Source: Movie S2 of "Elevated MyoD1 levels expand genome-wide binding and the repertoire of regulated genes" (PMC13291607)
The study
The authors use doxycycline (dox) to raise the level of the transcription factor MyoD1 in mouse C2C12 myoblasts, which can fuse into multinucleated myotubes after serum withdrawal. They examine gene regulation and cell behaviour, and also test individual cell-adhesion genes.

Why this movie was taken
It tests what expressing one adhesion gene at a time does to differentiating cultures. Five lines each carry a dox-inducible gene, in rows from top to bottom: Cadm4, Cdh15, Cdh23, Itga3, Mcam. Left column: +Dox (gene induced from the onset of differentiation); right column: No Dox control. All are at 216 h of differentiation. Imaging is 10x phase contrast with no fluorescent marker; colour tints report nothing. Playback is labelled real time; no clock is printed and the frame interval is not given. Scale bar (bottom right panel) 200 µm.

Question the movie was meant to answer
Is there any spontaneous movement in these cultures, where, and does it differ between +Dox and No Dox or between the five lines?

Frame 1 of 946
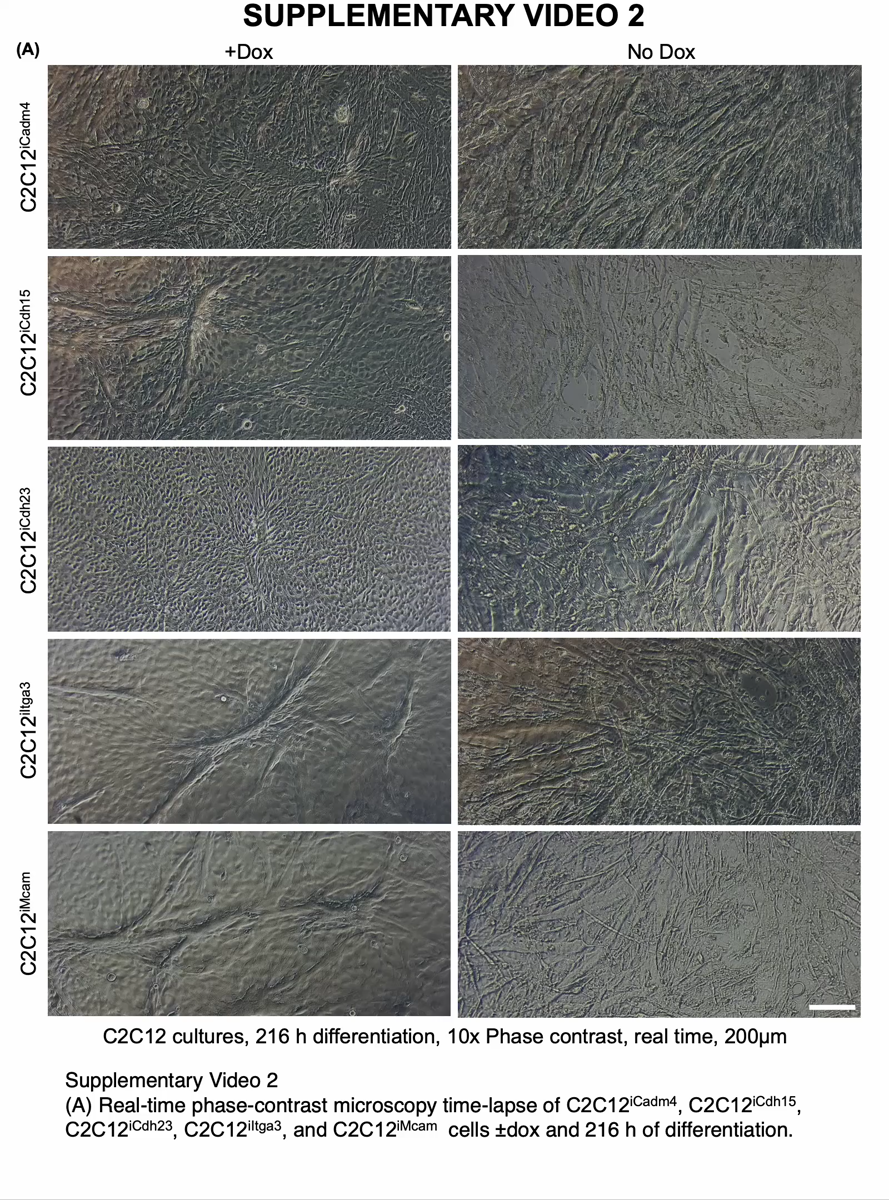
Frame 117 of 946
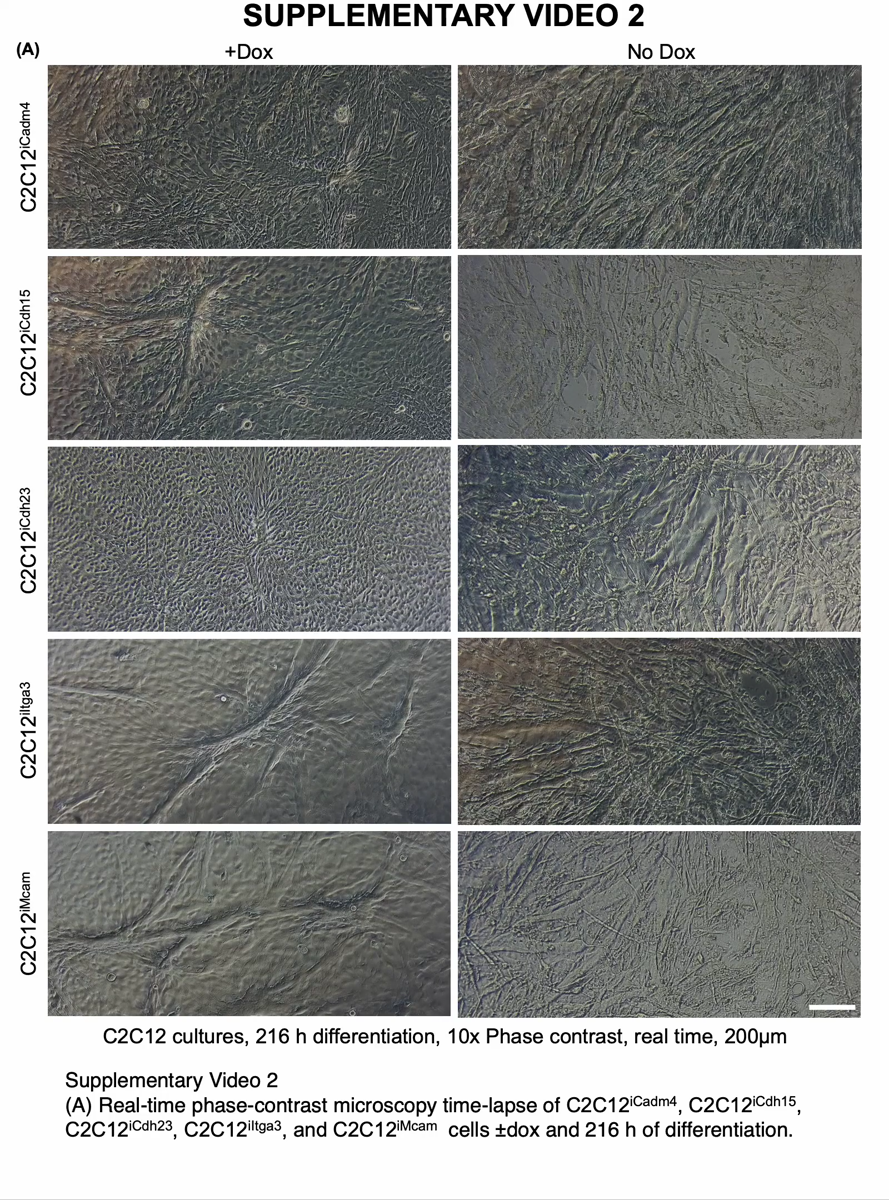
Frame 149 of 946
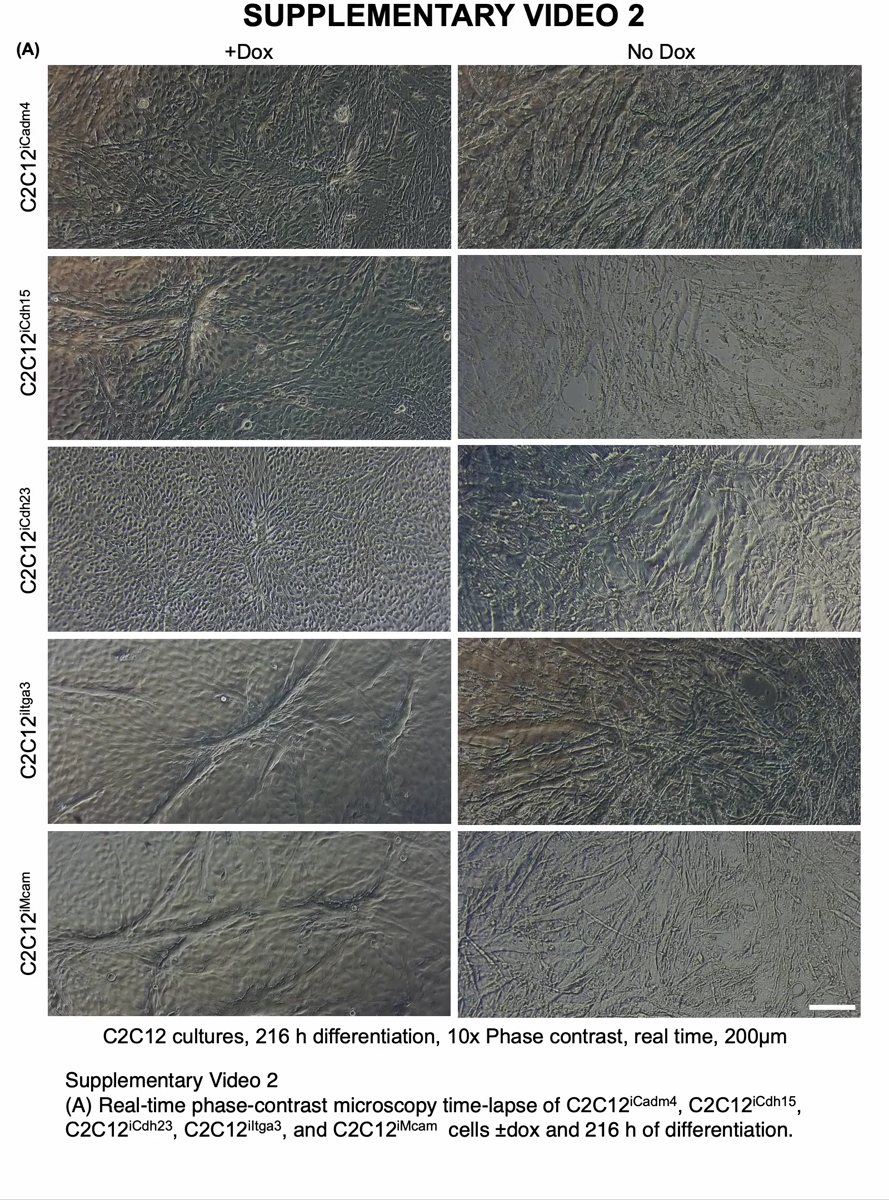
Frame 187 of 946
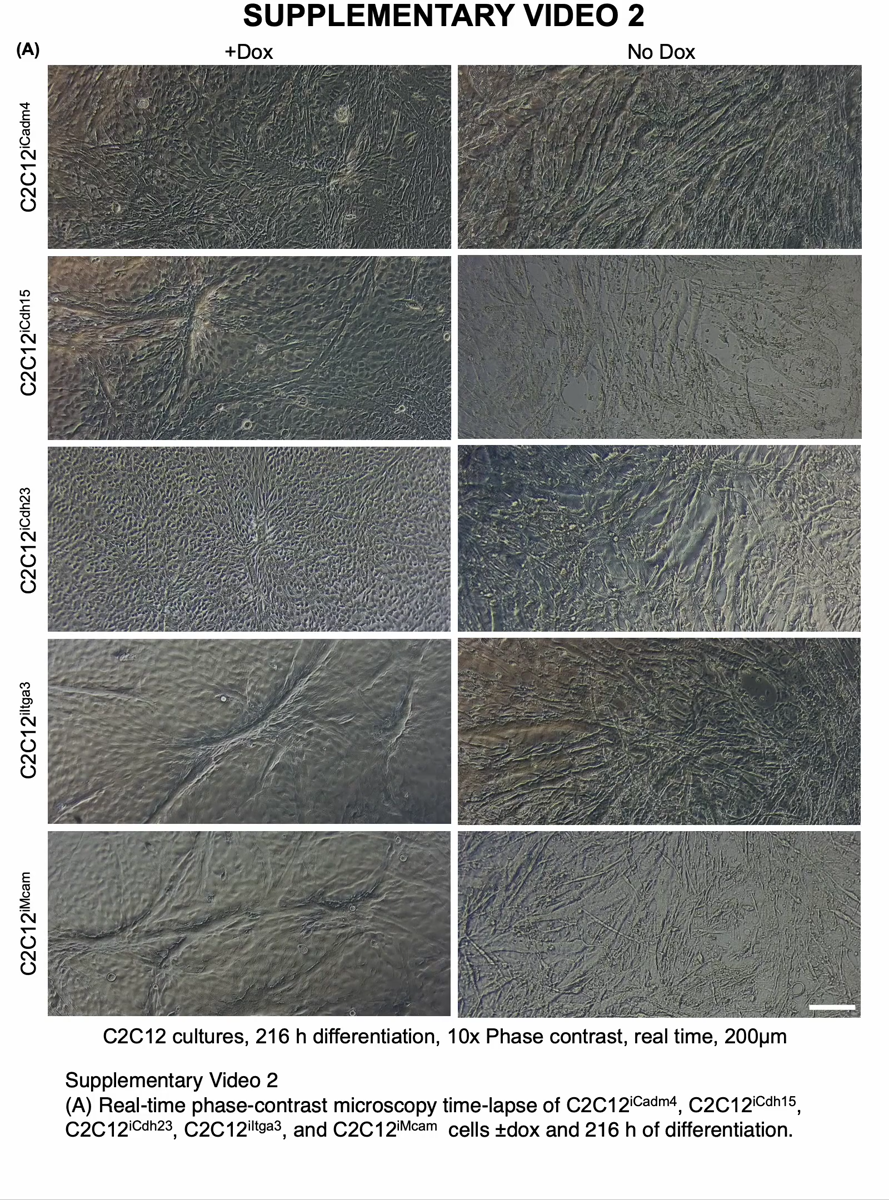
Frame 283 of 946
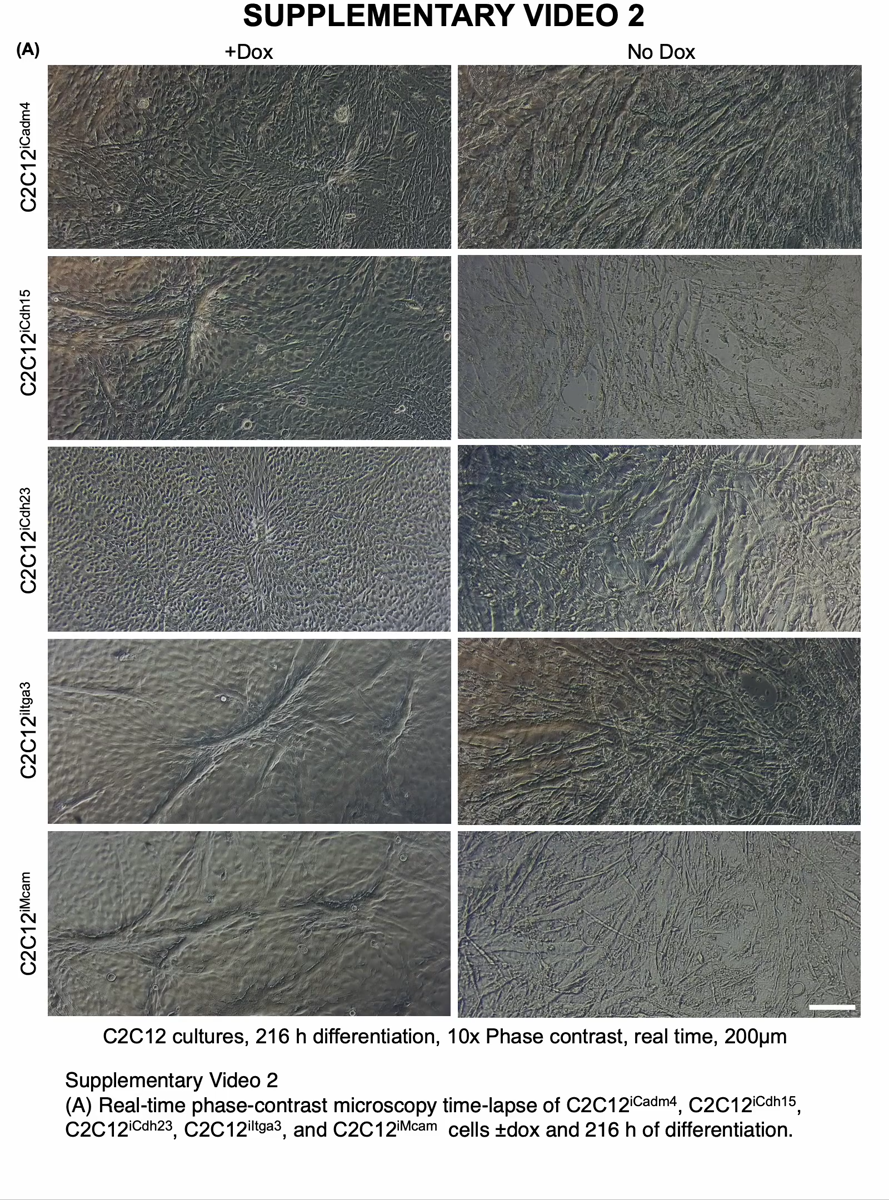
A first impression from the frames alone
Five structurally unrelated adhesion proteins all coincide with the same functional outcome. Seen: Cadm4, Cdh15, Cdh23, Itga3 and Mcam +Dox cultures all twitch with fast pulls and full recoil. Established: these are an immunoglobulin-family protein, a classical cadherin, an atypical cadherin, an integrin subunit and CD146, with different ligands and signalling. Inference: either many kinds of added adhesion converge on one limiting step (compaction, alignment, anchorage under load, or feedback onto the myogenic programme), or a shared factor such as dox or the transactivator drives it. Convergence would be notable because it would make adhesion in general, not one ligand, the limiting step.

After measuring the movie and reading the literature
Five different adhesion genes, one result: twitching
In this movie the filmed cultures with any one of five added adhesion genes twitch (5 of 5) and the untreated ones do not (0 of 5), but the paper already reports and interprets this, and its replicate wells show it is dependable for four of the five genes only.

Three tests that a causal claim needs are missing and cannot be run from the movie: dox-treated wild-type cells at 216 h, an inert membrane protein, and adhesion-dead mutants. Anything about why the cells twitch is therefore inference.

C2C12 myotubes on plastic often peel off after about a week. The question is whether five different adhesion proteins all let them twitch in place. In the filmed fields they do: 5 of 5 +Dox fields show repeated pulls and 0 of 5 No Dox fields do. The best blocks gave 25, 27, 11, 34 and 33 events for Cadm4, Cdh15, Cdh23, Itga3 and Mcam, with full recoil in all five and onset faster than relaxation in four, Cdh15 being the exception. No No Dox block moved more than 0.5 px, and on a finer grid none exceeded 0.2 px after drift removal, against 9 to 98 blocks in +Dox. Inserted 0.5 px shifts were recovered. The +Dox fields are uncorrelated, so a shared shake or copied clip is out. Movie S1 shows the same contrast for MyoD1.

The uniformity does not carry over to replicates. Fields were chosen as featuring myotubes. By my eye count of Fig. 4F, wells above 1 were 9, 7, 6 and 5 of 9 for Itga3, Cadm4, Mcam and Cdh15, but 2 of 9 for Cdh23, with 1 of 45 among the controls. The text names only those four genes.

The convergence is the paper's own conclusion: several genes each suffice, reflecting a partially redundant programme in which unfused adhesive myoblasts anchor the myotubes. It has dox controls in wild-type and Halo-NLS cells, negative at 144 h, and Cdh23/wild-type mixtures that contract when neither does alone.

Some evidence cuts against a simple adhesion reading. The mixing series is patchy. Only two of the five genes rise in the MyoD1 myoblast fraction. Firmly attached human myotubes contracted poorly in another study. Nor are the inputs fully independent: inducing Mcam or Cdh23 raises some of the other genes, lowers Cdh15 and lowers myogenic genes. Three lines were not profiled.

Verdict: a true observation in these fields, overstated for Cdh23 if generalised, cause untested here, and already reported, plotted and interpreted in the source. Low interest as a new finding. The useful follow-up is +dox wild-type and inert-membrane-protein controls at 216 h.

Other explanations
1. One shared programme rather than five independent inputs. Inducing Mcam raises Cdh23 and Cadm4, inducing Cdh23 raises Mcam and Cadm4, and both lower Myog, fusion and sarcomere genes at 48 h (Fig. S10B); the two responses correlate at 0.81. Against: 2 of 5 lines profiled; Cdh15 falls in both and Itga3 is unchanged in iCdh23, so the cross-induction is partial. About 50% that it is a substantial part of the convergence; it overlaps with anchorage.
2. Delayed or sparser differentiation as such. For: fusion falls in 5 of 5 lines, and contraction is 72 h later than in iMyoD1. Against: mixing helps at 144 h, but mixing also changes myotube density, so the two are not separated. About 30% as main cause.
3. Dox or transactivator alone at 216 h. For: no WT or HaloNLS +dox control found at 216 h. Against: negative at 144 h, no effect on fusion, and the authors state they never saw WT contract under their conditions. About 5-10%.
4. Load from any overexpressed membrane protein. For: no such control; HaloNLS is nuclear. Against: nothing direct. About 10%.
5. Field selection. It cannot make the pixel motion but does overstate Cdh23 (1 of 1 filmed, 2 of 9 wells).
6. Drift, compression or shared vibration: rejected.

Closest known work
Nearest: PMC13291607 (opened; the source): same observation, same convergence, same anchorage reading, with replicates and 144 h dox controls. Left as new after it: only the pixel-level detail (focal extent, recoil), of little weight.
PMC6555731 (opened): C2C12 myotubes can contract spontaneously and often detach from plastic at 7-10 days; a more adhesive and flexible gelatin substrate makes detachment less likely, with a film of spontaneous contraction. Same anchorage logic; the substrate, not a cell adhesion gene, supplies it.
PMC7411013 (opened): soft gelatin lets C2C12 myotubes last for weeks and contract spontaneously (day 12), while they delaminate from plastic at about a week. No adhesion gene added.
PMC8776910 (opened, passages): fibroblast feeders let human myotubes contract under electrical stimulation, with no spontaneous contraction. Same idea of supporting unfused cells; differs in being evoked, and it links firm substrate adhesion with weak contraction.
PMC4728358 (opened, passages): E-cadherin cytoplasmic domain blocks C2C12 fusion by lowering surface cadherins; no contraction in the passages read.
PMC5703611 (not opened; abstract): MCAM in myotube polarity.

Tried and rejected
Raw frame difference as the motion measure: dominated by spikes every 29 frames in all panels, replaced by block displacement. First peak finder: its threshold rose with a noise estimate inflated by frequent twitches and found events only in Cdh23; replaced by threshold crossing on normalised traces. That detector misread drift as one event in two No Dox fields; resolved by drift removal. Small bright specks in the temporal-SD maps of Cadm4 and Itga3 No Dox: retested on 12 px blocks, none above 0.2 px, so taken as debris or loose cells. Copied clip or common vibration: no correlation at any lag. My first draft called the onset fast in all five fields; it is measurably faster than the fall in four. Six literature searches found no other paper where single adhesion genes make C2C12 twitch; the search matches titles and abstracts only.

